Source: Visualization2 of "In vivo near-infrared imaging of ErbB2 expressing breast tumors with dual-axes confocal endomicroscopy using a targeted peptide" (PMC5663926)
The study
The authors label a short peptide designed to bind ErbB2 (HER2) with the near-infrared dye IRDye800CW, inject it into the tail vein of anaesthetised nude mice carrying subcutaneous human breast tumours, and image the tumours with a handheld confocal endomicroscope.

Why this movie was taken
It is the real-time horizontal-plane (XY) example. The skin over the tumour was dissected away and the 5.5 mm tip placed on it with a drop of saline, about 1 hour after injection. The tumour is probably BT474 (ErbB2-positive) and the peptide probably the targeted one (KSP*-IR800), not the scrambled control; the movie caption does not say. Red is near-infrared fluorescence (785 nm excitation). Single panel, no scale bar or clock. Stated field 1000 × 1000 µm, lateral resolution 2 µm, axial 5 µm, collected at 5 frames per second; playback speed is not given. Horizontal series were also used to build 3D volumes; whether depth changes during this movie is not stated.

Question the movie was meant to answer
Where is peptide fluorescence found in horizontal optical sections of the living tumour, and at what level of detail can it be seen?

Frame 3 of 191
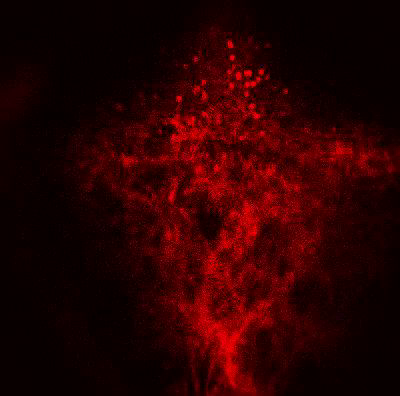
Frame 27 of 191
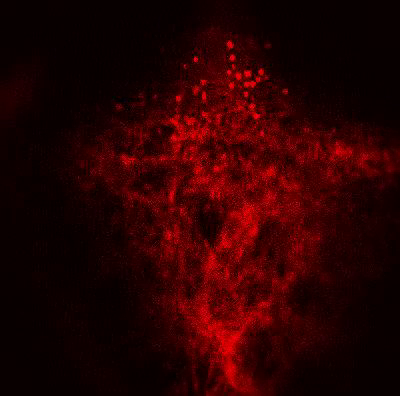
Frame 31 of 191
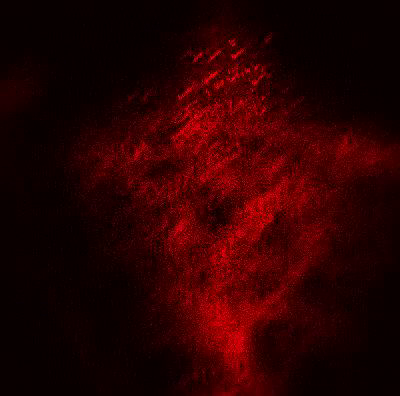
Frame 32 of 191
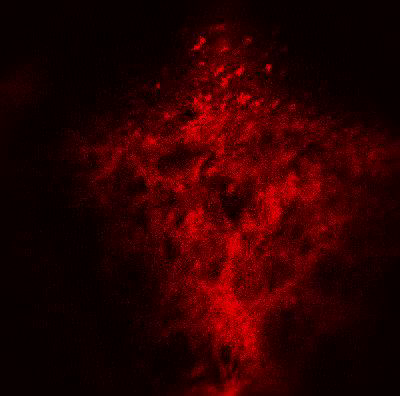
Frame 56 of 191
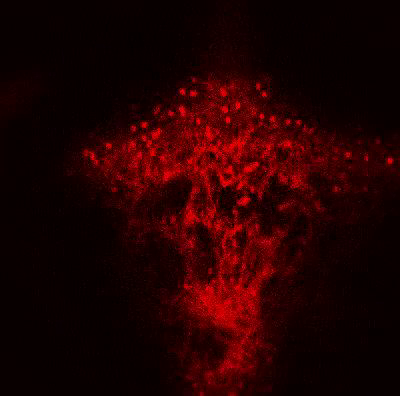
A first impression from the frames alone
The lit area keeps a four-lobed outline fixed to the instrument while the tissue slides beneath it, so the apparent dome may not be tumour anatomy. The frames show signal confined to a kite or cross with tips at nearly the same field positions (two along each scan axis). This holds although cells and strands were carried about 0.5 mm between frames 81 and 139. A real tumour margin should have moved with the tissue. In frames 125-144 cell-sized bodies occupy all four tips at once, and in the shallowest plane (frame 62) signal shrinks toward the two scan axes. Inference: the optical section is probably curved, or the tip window moulds the tissue, so each frame samples deeper layers centrally and shallower ones toward the edges. Reduced sensitivity at the corners could add to this, but would not by itself put a distinct cell layer at the tips. This changes the notes' reading: bodies 'at the margin' would be a depth contour, not a tumour edge, and each frame already mixes layers.

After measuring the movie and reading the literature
Glowing outline stays put while tissue slides
In one movie the edge of the glowing tumour area stays nearly in place while the tissue slides about 0.45 mm beneath it, so it is set by the microscope or its contact with the tissue rather than being a tumour edge, but no test here shows which part of the instrument shapes it.

The test that would settle the cause, a flat fluorescent film imaged with the same scan, does not exist here, and no depth is recorded. One supporting test also failed, so the claim is narrower than the first reader's.

What stands is the behaviour of the outline in one movie. Fluorescent peptide fills a kite-shaped area of tumour. Between frames 81 and 139 the tissue slid about 448 µm while the outline kept its place. Taken event by event, thresholded outlines fit 'fixed' better than 'moves with tissue' in 10 of 11 slides; one slide fits slightly better the other way, some margins are tiny, and a synthetic moving outline is detected correctly. Blurred brightness, which includes the moving interior, favours 'moved' in 10 of 11 of the same short slides and only separates clearly over long distances (0.76 fixed, -0.43 moved). A border belonging to the tissue is therefore very unlikely.

The outline is not constant. In 6 of 6 chosen frame pairs with at most 8 µm of net sideways motion, some part of the rim moved 75-185 µm, and it reversed in two out-and-back passages. That is what a depth contour would do, though depth itself is inferred. Lit area ranges from 26% to 63%, and the top lobe vanishes at frame 62.

What does not stand is the claim that bodies demonstrably crowd the rim. With a brightness-relative detector they do in 16 of 18 frames, but in only 3 of 18 with an absolute one, and implanted spots show the first detector misses more in the bright core. By eye, bodies do form the outer skin of the dome in Figure 4E's companions, Visualization1 and 3, which keeps layer mixing plausible but unproven from this movie.

Figure 4F shows a similar four-lobed outline without comment, and Figure S5 a mirror scanning after the focusing mirror and a flat-faced lens. A curved section is the leading explanation at about 45%. Tip-moulded tissue and uneven sensitivity are live: left corners stay dark at every depth while right corners brighten in deep planes. A plain arc is also too shallow for the dome and does not make concave sides.

The nearest paper opened, PMC6562488, describes the same kind of instrument without discussing this in the passages read. The finding is a caution about reading an outline as anatomy; it does not challenge the reported peptide uptake.

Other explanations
1. Tip-moulded or naturally convex tissue meeting the tip. For: soft tumour in contact, fixed contour, dome in XZ. Against: flat tip face as drawn; four concave-sided lobes not expected of a smooth bulge. Not excluded; main cause about 0.25.

2. Fixed sensitivity loss (vignetting or beam-overlap loss at combined deflection). For: left corners barely brighten in deep planes (upper left 8.3 to 13.8, lower left 9.4 to 12.1), concave sides. Against as sole cause: upper right rises 8.5 to 45.3 and lower right 12.8 to 33.9, and the rim moves in 6 of 6 chosen pairs. With the rim-body test now failed, this rival is stronger than I first said; main cause about 0.25, contributor likely.

3. A tumour edge attached to the tissue. Against: 10 of 11 events and 10 of 10 long pairs; 1 event and the blurred-brightness measure go the other way over short shifts. About 0.04.

4. Registration or display artefact. Against: synthetic shifts recovered, positive control passed, negligible saturation. About 0.01-0.02; weak steps at plane changes remain.

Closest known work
Nearest opened: PMC6562488 (passages). Same: 5.5 mm near-infrared dual-axis design, mirror scanning after the focusing element, hemispherical lens touching tissue, XY and XZ up to 1000 µm. Differs: ex vivo colon; no mention of a curved section in the passages found. Left as new: only the measurement that this movie's outline stays while tissue slides and shifts when the plane changes.

Also opened in passages: PMC7482651 (handheld dual-axis mosaics; no match for curvature terms), PMC6412441 (review; post-objective designs; no curvature statement found), PMC9684518 (distal MEMS endomicroscope; none found).

Not readable: PMC7723749, Wei 2019, whose title names pistoned MEMS actuation for flat-field imaging in a dual-axis microscope, and PMC4771446. From its title alone, Wei 2019 suggests field flattening was already a recognised problem; that is inference.

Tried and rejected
Withdrawn after checking: bodies several times denser along the rim, and '152 of 189 frames' (consecutive frames are not independent, and the detector favours dim edges). Corrected: the 72-to-61 rim comparison included about 50 µm of sideways motion; replaced by matched pairs such as 45-61. Rejected: tumour edge carried by tissue; a wholly fixed mask; the left-lobe jump at frames 106-112, probably a threshold effect of a dark hole. Short-event blurred brightness went against the claim (10 of 11) and is reported. Ten searches found no readable account of curvature in this instrument.

